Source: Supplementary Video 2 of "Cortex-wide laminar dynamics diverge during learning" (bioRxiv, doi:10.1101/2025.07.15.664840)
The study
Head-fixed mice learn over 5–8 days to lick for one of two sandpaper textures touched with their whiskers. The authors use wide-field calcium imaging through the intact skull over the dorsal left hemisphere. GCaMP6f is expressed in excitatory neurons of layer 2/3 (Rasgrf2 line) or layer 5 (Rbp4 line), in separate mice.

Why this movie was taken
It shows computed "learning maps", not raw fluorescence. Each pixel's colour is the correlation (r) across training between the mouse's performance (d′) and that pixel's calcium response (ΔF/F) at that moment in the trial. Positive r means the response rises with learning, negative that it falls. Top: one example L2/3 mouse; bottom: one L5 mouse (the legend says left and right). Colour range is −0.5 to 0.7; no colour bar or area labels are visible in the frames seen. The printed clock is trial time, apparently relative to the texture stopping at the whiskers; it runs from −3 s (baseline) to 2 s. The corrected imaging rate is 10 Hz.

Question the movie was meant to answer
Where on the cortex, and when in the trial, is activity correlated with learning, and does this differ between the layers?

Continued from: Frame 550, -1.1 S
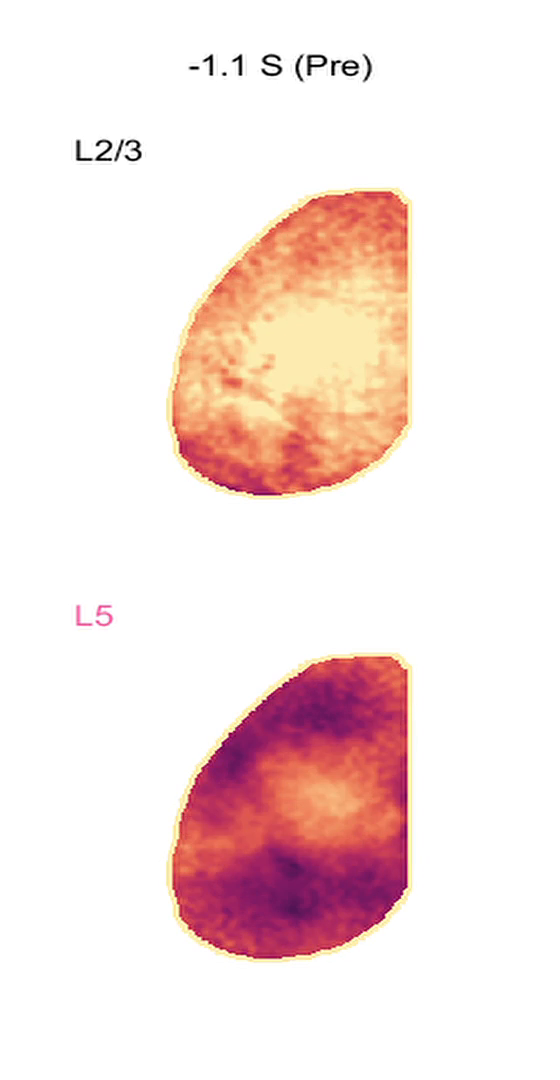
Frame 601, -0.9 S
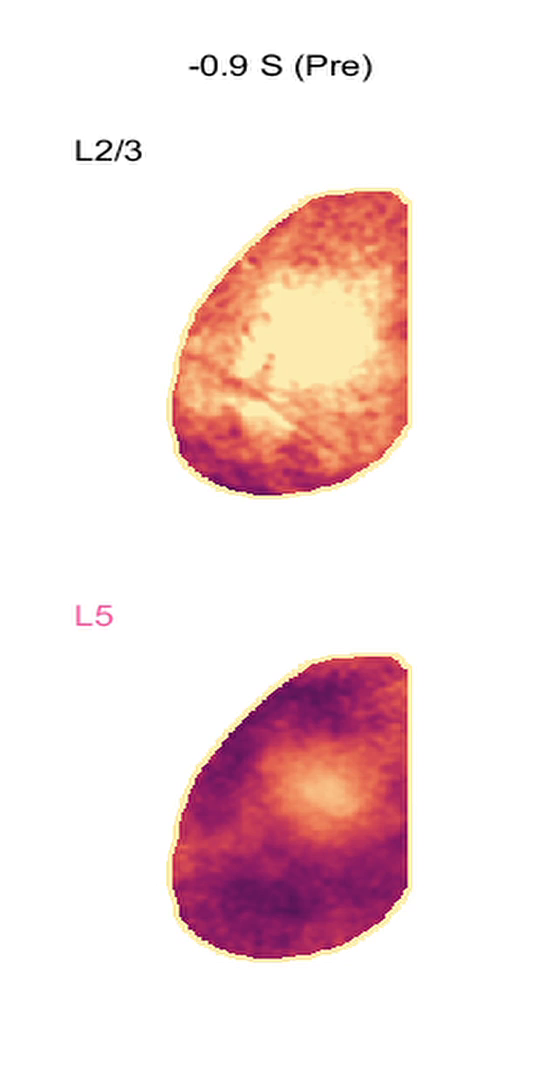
Learning now concentrates pre-touch activity into one compact central focus in each layer, probably limb or trunk somatosensory cortex with adjoining motor cortex. In L5 this focus becomes rounder and gains a stronger link to d′ while the cortex around it drops, so a hemisphere-wide shift cannot explain the change. The L2/3 core also tightens, with a sharper edge and slight forward growth, as its midline, frontal and posterolateral surroundings weaken; saturation hides its peak.

Matching foci in two mice suggest a common process, such as learned posture or forelimb readiness as the texture approaches. The layers differ more outside them: L5 is probably reduced with learning while much of L2/3 stays positive. Local inhibition or fewer unrelated movements could produce this contrast.

L5's frontal and anterolateral lows rejoin along the lateral margin, so the split I described was transient. Its fading lateral band further weakens whisker anticipation, if that area is barrel cortex.

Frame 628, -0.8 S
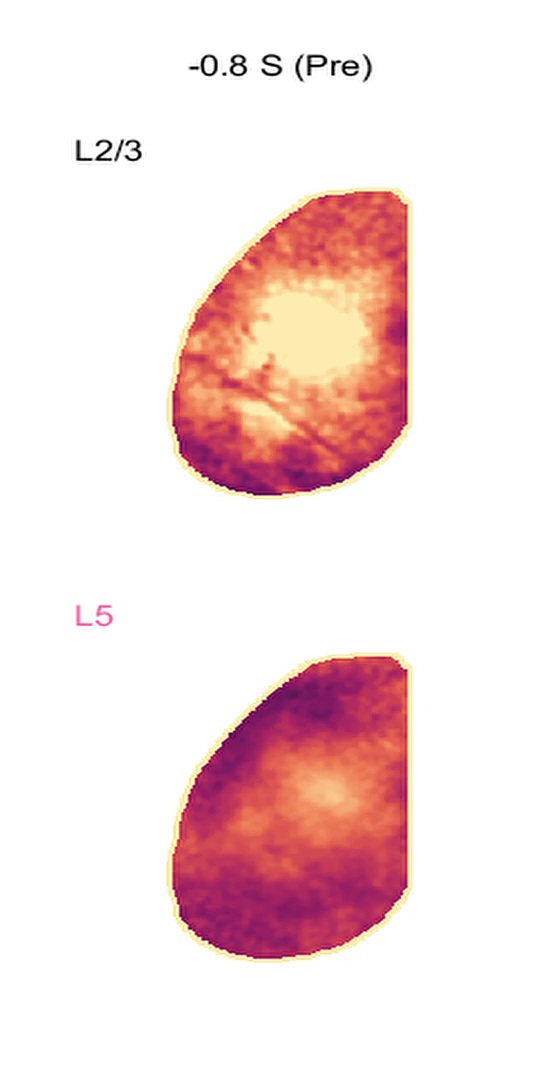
L5's learning-related activity now spreads beyond its central focus, probably limb or trunk sensorimotor cortex, while that focus barely changes. The link to d′ rises in a posterolateral band with two small patches and across the posterior low, which becomes shallower. One patch overlies the site that touch activates in the study's activation maps, so it is probably barrel cortex; the other, behind and medial to it, is probably rostrolateral parietal cortex, where an earlier L2/3 study of this task found pre-touch activity growing with learning (PMC7142160). Learned whisking or expectation of touch could recruit this tissue as the texture approaches, so my view that the fading lateral band weakened whisker anticipation was premature. The frontal-anterolateral low largely persists, so the rise is not hemisphere-wide, and frontal restraint remains plausible.

L2/3 goes the other way: its saturated core shrinks slightly and its posterior and frontal surroundings weaken, leaving a posterolateral patch more isolated beside a vessel-like streak. The central foci still overlap, but their surroundings now diverge, so a single behaviour common to both mice explains less. L5's earlier sharpening looks transient, and one 0.1 s step cannot show whether this broadening will last.

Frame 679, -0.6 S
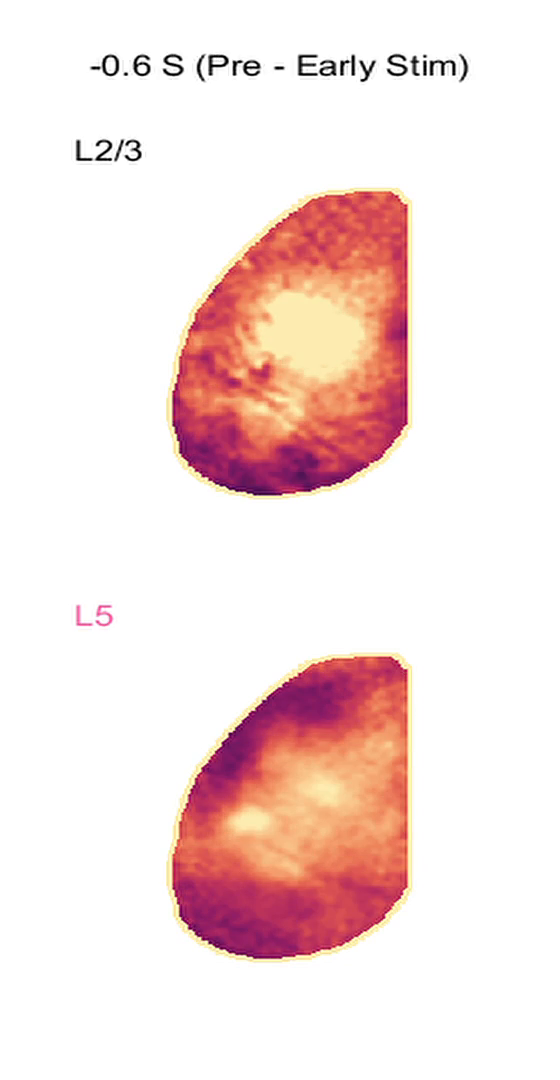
L5 now develops a second, compact learning-related focus in lateral cortex. It overlies the site that the texture activates in the study's activation maps, apparently of the same mouse, so it is probably barrel cortex. It appears by −0.7 s where tissue was only faintly raised, then strengthens to about 0.7 by −0.6 s as the central focus also intensifies. The broadening seen at −0.8 s has therefore lasted, which makes a one-frame fluctuation less likely. Better-performing days may bring more whisking toward the approaching texture or stronger responses to first whisker contacts; in an earlier study, contact began on average a third of a second before the texture stopped (PMC7142160). The maps cannot separate these without whisker tracking.

L5's rise extends toward the midline and into a smaller posterolateral patch, but stops at a sharp border with the persistent frontal-anterolateral low; posterior cortex also stays comparatively low. This contrast favours selective somatosensory recruitment over a general increase in arousal.

L2/3 gains no matching lateral focus, and r in its barrel cortex instead falls to about 0.2. The activation maps show a strong response there already in the naive mouse, so d′ had less to track. L2/3's saturated core shrinks slightly.

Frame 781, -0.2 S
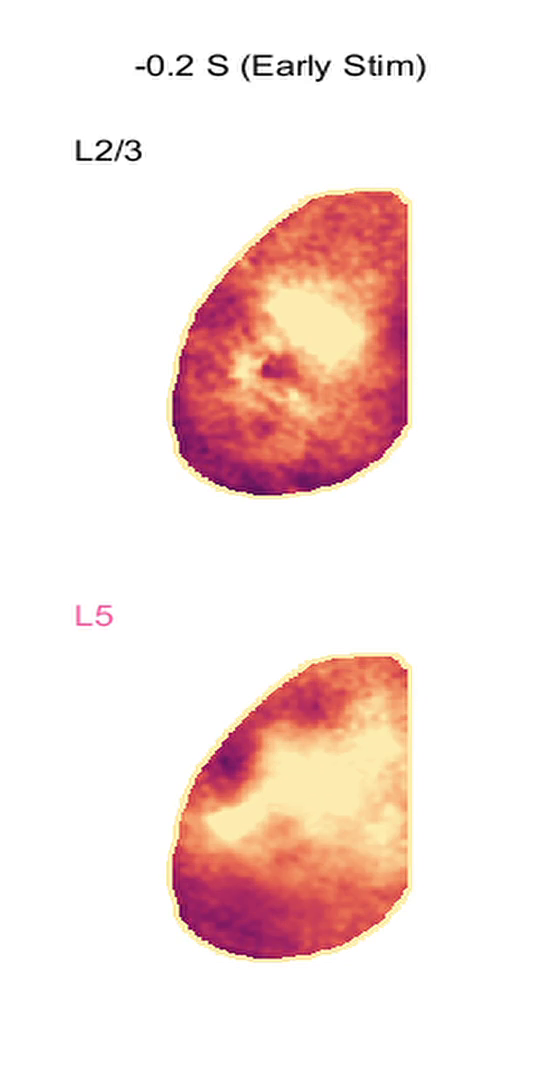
L5's learning-related activity now joins into one sensorimotor territory as the texture reaches the early-stimulus phase. The lateral focus, probably barrel cortex, and the central focus first merge at −0.5 s, separate again at −0.4 and −0.3 s as each stays high, and rejoin by −0.2 s, when the high also spreads to the midline and anteromedially, probably into whisker-related and secondary motor cortex. Barrel cortex is known to project to motor cortex, so learning may strengthen their joint recruitment by first contacts or active whisking. Saturation hides which area peaks, and GCaMP6f is too slow to show who drives whom.

The frontal-anterolateral low shrinks to two remnants and medial frontal cortex turns positive, so learned motor restraint now explains less of frontal cortex. Posterior L5 stays low and the posterolateral patch fades, so recruitment remains regional.

L2/3's core contracts to an oblique strip, while a small lateral patch emerges in barrel cortex, now at about 0.6, beside a sharpening low spot. In the activation maps, the spot belongs to the touch-responsive zone and responds about equally in naive and expert mouse. L2/3 touch responses therefore seem to grow laterally and anteriorly within and around barrel cortex, while its medial part was already driven.

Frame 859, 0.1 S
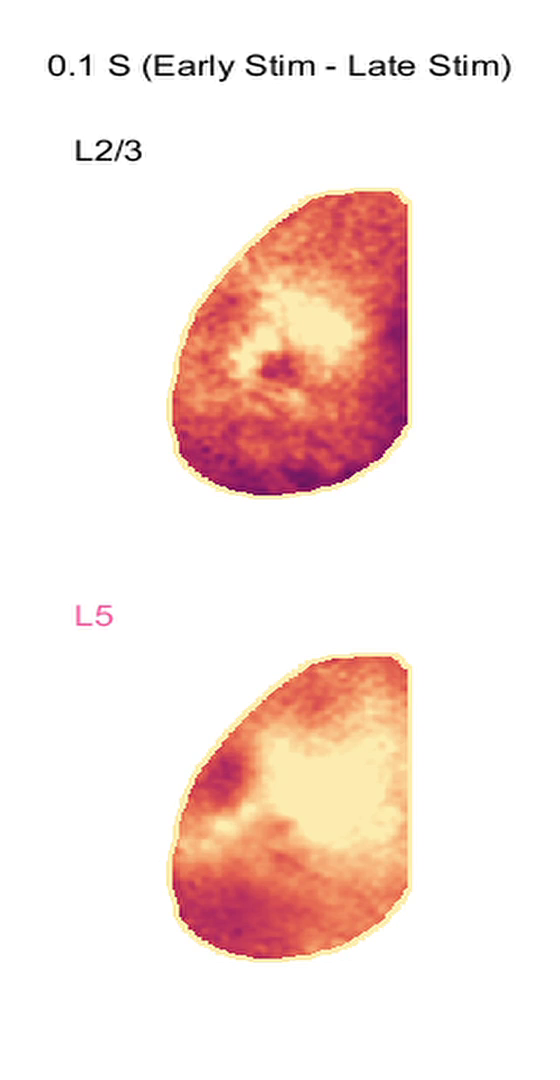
As the texture stops at the whiskers, learning-related activity shifts in opposite directions in the two layers. L2/3's central core shrinks while its lateral patch grows into an arc reaching toward it, and the anterolateral low lifts. The arc borders and partly covers the touch focus of barrel cortex, so L2/3 responses to texture contact probably become wider or longer with d′ as the earlier, probably anticipatory signal recedes. The midline, probably retrosplenial or medial motor cortex, falls further, so the rise is regional. The low spot inside the arc stays near zero; it responds to touch in both naive and expert activation maps, so it is better read as barrel cortex whose response changed little than as silent tissue, although a vessel may sharpen its outline.

L5's lateral focus instead weakens and its bridge thins, while the central territory remains saturated, briefly reaching the midline at 0 s before drawing back. My suggestion of joint barrel–motor recruitment therefore fits only a brief phase. Medial L5 may now carry preparation for licking or sustained whisking. The frontal low gives way to a clearly positive link, leaving the anterolateral low near zero, so learned restraint explains still less of frontal L5.

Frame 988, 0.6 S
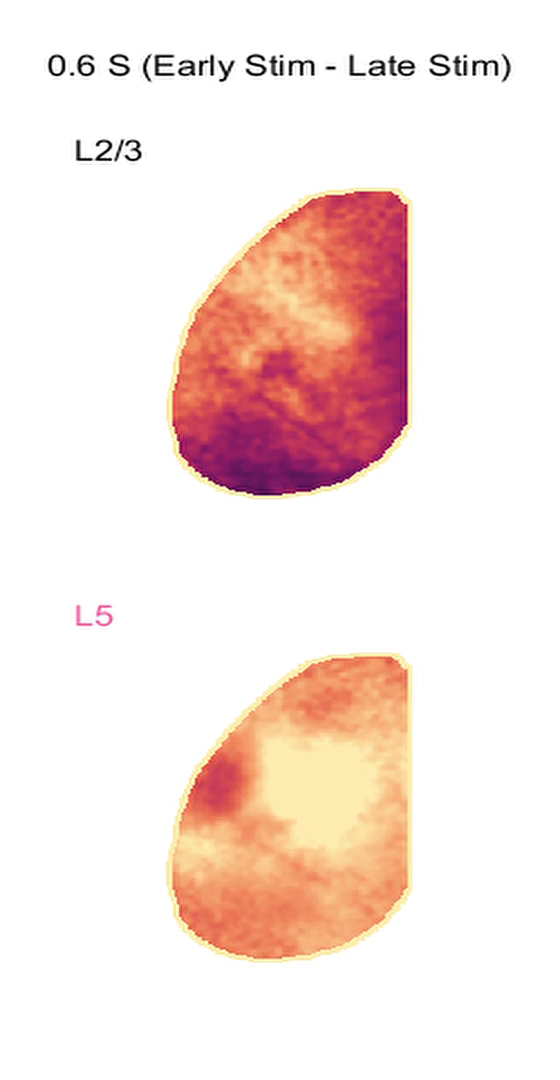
After texture contact, L5's learning link becomes sustained and widespread, while L2/3's weakens and shifts. At 0.2 s the layers briefly move apart, L2/3 rising across much of the hemisphere as L5 dips around its core; at 0.3 s both reverse, and L5 then stays high. Its central sensorimotor territory remains saturated, retreating somewhat from the midline by 0.6 s, while posterior cortex reaches about 0.3. Better-performing days may bring sustained whisking, choice-related activity or preparation to lick, with arousal or movement engaging cortex more broadly; in an earlier study of this task, whisking and body movement during touch grew with learning (PMC7142160). The anterolateral low persists but rises to a weakly positive 0.15, so suppression is no longer a secure reading there.

L2/3's core drops sharply at 0.3 s, then a weaker oblique band extends anterolaterally, probably into forelimb or orofacial sensorimotor cortex, while posterior cortex, probably visual, turns negative. The lateral arc mostly fades, so my proposed contact-related strengthening was brief. L2/3 neurons may still fire: only their link to d′ has weakened. L5's output cells could carry the later action phase, but this compares only two mice.

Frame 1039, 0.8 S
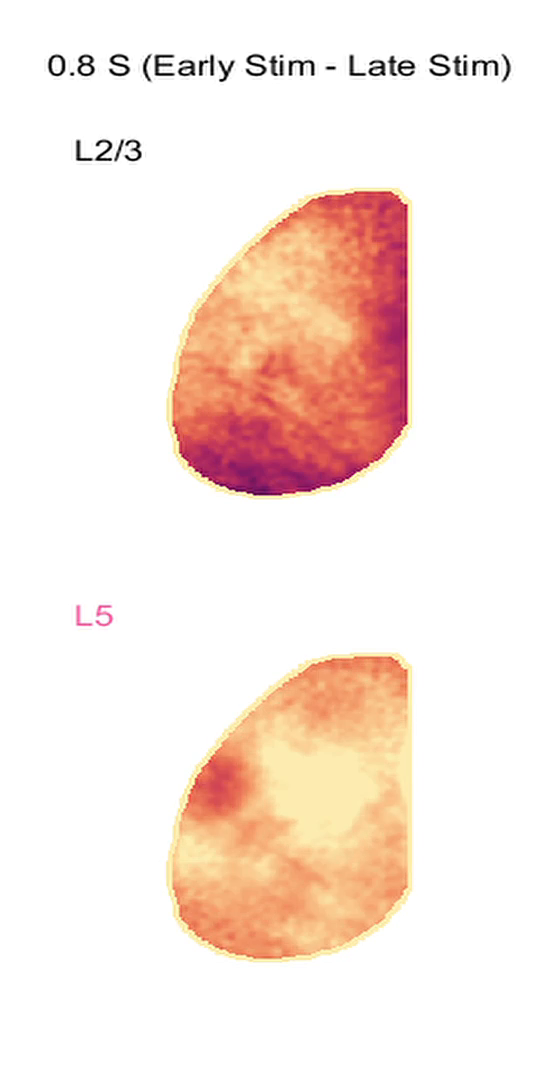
L2/3 regains its positive link to learning late in the touch period, so my suggestion that L5 alone might carry the action phase now looks too exclusive. Over 0.2 s the oblique band widens steadily through anterolateral and central cortex, probably forelimb, orofacial and whisker sensorimotor areas. The posterior low shrinks toward the margin, probably in visual cortex, while the midline stays low. Sustained whisking, choice or preparation to lick could recruit this tissue more strongly on better days. The low spot within barrel cortex fills in to about 0.2. In the activation maps its naive touch response has ended by now, while the expert's remains slightly raised, so sustained activity rather than first contact probably sets the link here.

L5 stays broadly positive. Its saturated core reaches the midline at 0.7 s, then draws back by 0.8 s, leaving only a thin medial strip, so that spread was brief. Posterior and frontal cortex remain positive, at about 0.4 to 0.5, and the anterolateral low persists in relative terms. Both layers' broad rise allows a shared movement or arousal component, but their different midline signals show it is not the whole explanation.

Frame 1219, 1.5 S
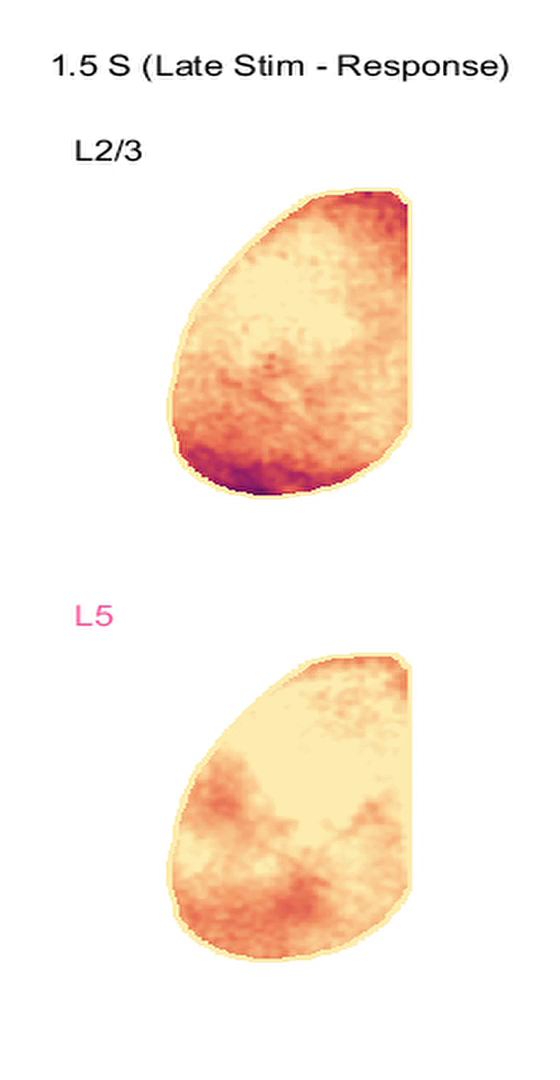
As the late touch period gives way to the response, both layers link more sensorimotor cortex to learning, but with different time courses. L2/3 ramps: its anterolateral-central high grows and saturates, while the midline low lifts from posterior to anterior, leaving lows at the frontal-medial tip and posterior rim, probably visual cortex. L2/3 may accumulate touch- or choice-related activity, although GCaMP6f's slow decay smooths any ramp.

L5 is already high and swells twice. Its saturated area reaches the midline and posteromedial cortex around 1 s and frontal cortex by 1.1 s, shrinks to a central core by 1.3 s, then covers most of frontal-motor cortex at 1.4 s and begins to retreat by 1.5 s. The scale's ceiling exaggerates these waves: average frontal r moves only from about 0.64 to 0.59 to 0.67. Frontal cortex, strongly negative after the cue, is now among the most positive tissue, which fits restraint early in the trial followed by lick preparation on better days, though licking or other movement could contribute. A posterior zone, probably visual or parietal, becomes less positive from 1.1 s, at about 0.3, so the second swell is regional.

L2/3's midline recovery weakens my use of midline differences against a shared movement or arousal component.

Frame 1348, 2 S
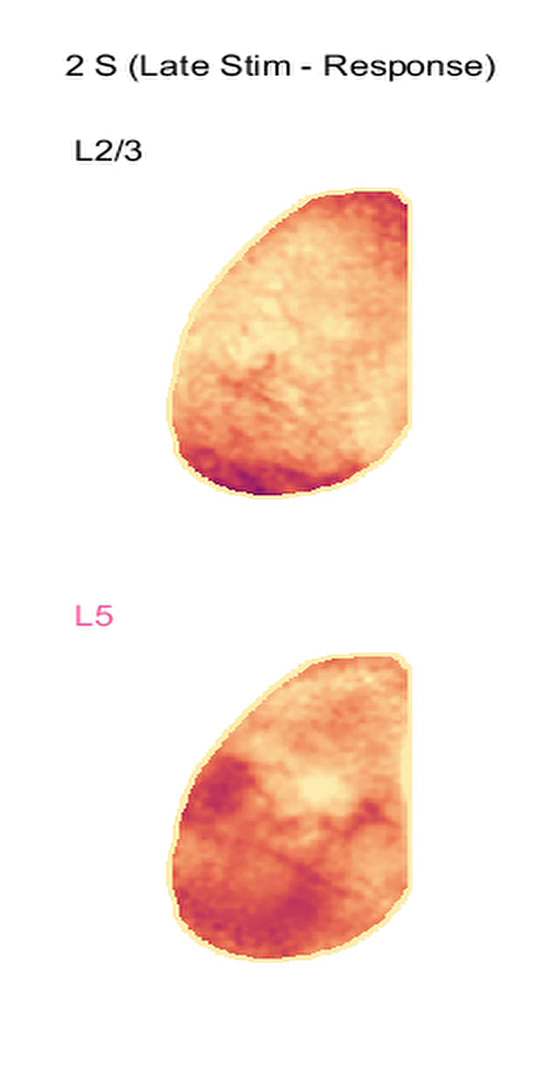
L5's link to learning contracts as the response period begins. Its saturated territory withdraws from frontal-motor cortex, leaving by 2 s one small central focus, probably limb or trunk sensorimotor cortex, plus a thin midline strip. The tissue around this peak still keeps a moderate positive link, about 0.4 to 0.55 in frontal cortex. The focus sits near the pre-touch one, so the same L5 territory probably carries a posture- or movement-related signal through much of the trial. The frontal maximum was therefore brief, which suits lick preparation better than sustained licking, although variable lick timing could also dilute the correlation.

The anterolateral and posterior lows deepen mainly after 1.8 s, to about 0.1: activity there hardly tracks d′, rather than being clearly suppressed.

L2/3's ramp also ends. Its anterolateral-central high loses saturation, while posterolateral cortex dips until 1.8 s and partly recovers. Most of L2/3 stays positive, though the frontal-medial tip is weaker and the posterior rim lowest. Both layers end positive almost everywhere, L2/3 more strongly on average (about 0.5 against 0.35), further weakening my idea that L5 dominates the action phase, though with one mouse per layer.

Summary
Dorsal cortex appears to change its link to performance region by region and moment by moment as mice learn the texture task. GCaMP6f reports excitatory activity in L2/3 or L5, and each map shows whether that activity rises or falls with d′ across training, lighter meaning higher r. At baseline (−3 to −2.1 s), neither layer holds a stable regional pattern. From the cue (−2 s), L5's link turns negative across the hemisphere, deepest in frontal-motor cortex and later also visual cortex, while L2/3, after a brief dip at −1.8 s, builds a central-posterior high that saturates by about −1.4 s. Before touch (−1.1 to −0.9 s), both layers gain a central focus, probably limb or trunk sensorimotor cortex. L5 then adds a lateral focus, probably barrel cortex (−0.7 s), which merges with the central one briefly at −0.5 s and again by −0.2 s, while L2/3 contracts. After touch, L5 rises broadly at 0.3 s as L2/3's core drops. L2/3 then ramps up until about 1.4–1.5 s, when L5's frontal link peaks. By 2 s both layers remain mostly positive, L2/3 more strongly, and only a small central L5 focus is still saturated.

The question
The movie answers this partly. Learning-related activity is regional and changes with trial phase: baseline is weak and unstable (−3 s), the cue period brings opposite links in the two layers (−1.9 s), and sensorimotor cortex dominates before and around touch (−1.3 to −0.2 s). The clearest contrasts are L5's negative cue period against L2/3's positive one, L5's joined barrel-central high at −0.2 s against L2/3's compact core, and at 0.6 s a wholly positive L5 against an L2/3 with negative posterior cortex. The central foci largely overlap, so the layers are not wholly distinct. The study's activation maps, apparently from the same mice, support the barrel-cortex label and the shrinking L5 cue response. With one mouse per layer, no area borders, and saturation hiding peaks, the movie cannot establish a general layer difference or name other areas securely.

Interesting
1. Frontal-motor L5 reverses its link to d′, from about −0.5 at −1.8 s through zero near −0.5 s to about 0.45 when the texture stops and 0.7 at 1.4 s. Most of the reversal therefore accompanies touch, well before the response. Learning may restrain early movement, then engage frontal cortex for touch-guided choice, whisking or lick preparation. The reversal is clear in this mouse; its cause is uncertain. Video-based movement regression and phase-specific inhibition of frontal L5 would test this.

2. A central focus recurs in both layers, medial and anterior to barrel cortex, at −0.9 and −0.2 s, with an L5 remnant at 2 s. It could carry learned posture or forelimb readiness; body movement during touch grows with learning in this task (PMC7142160). I am fairly confident of the focus, less of its identity. Mapping limb and whisker areas while tracking posture would help.

3. A spot inside L2/3's lateral patch keeps r near zero around touch (−0.2 s) and partly fills in by 0.8 s. In the activation maps it is part of the touch-responsive zone and responds about equally in naive and expert mouse, so learning may widen or prolong barrel-cortex responses around a part that was already driven. I think this more likely than a vessel, though one may sharpen the edge. Whisker mapping and two-photon imaging of the spot and its surround across training would distinguish these.

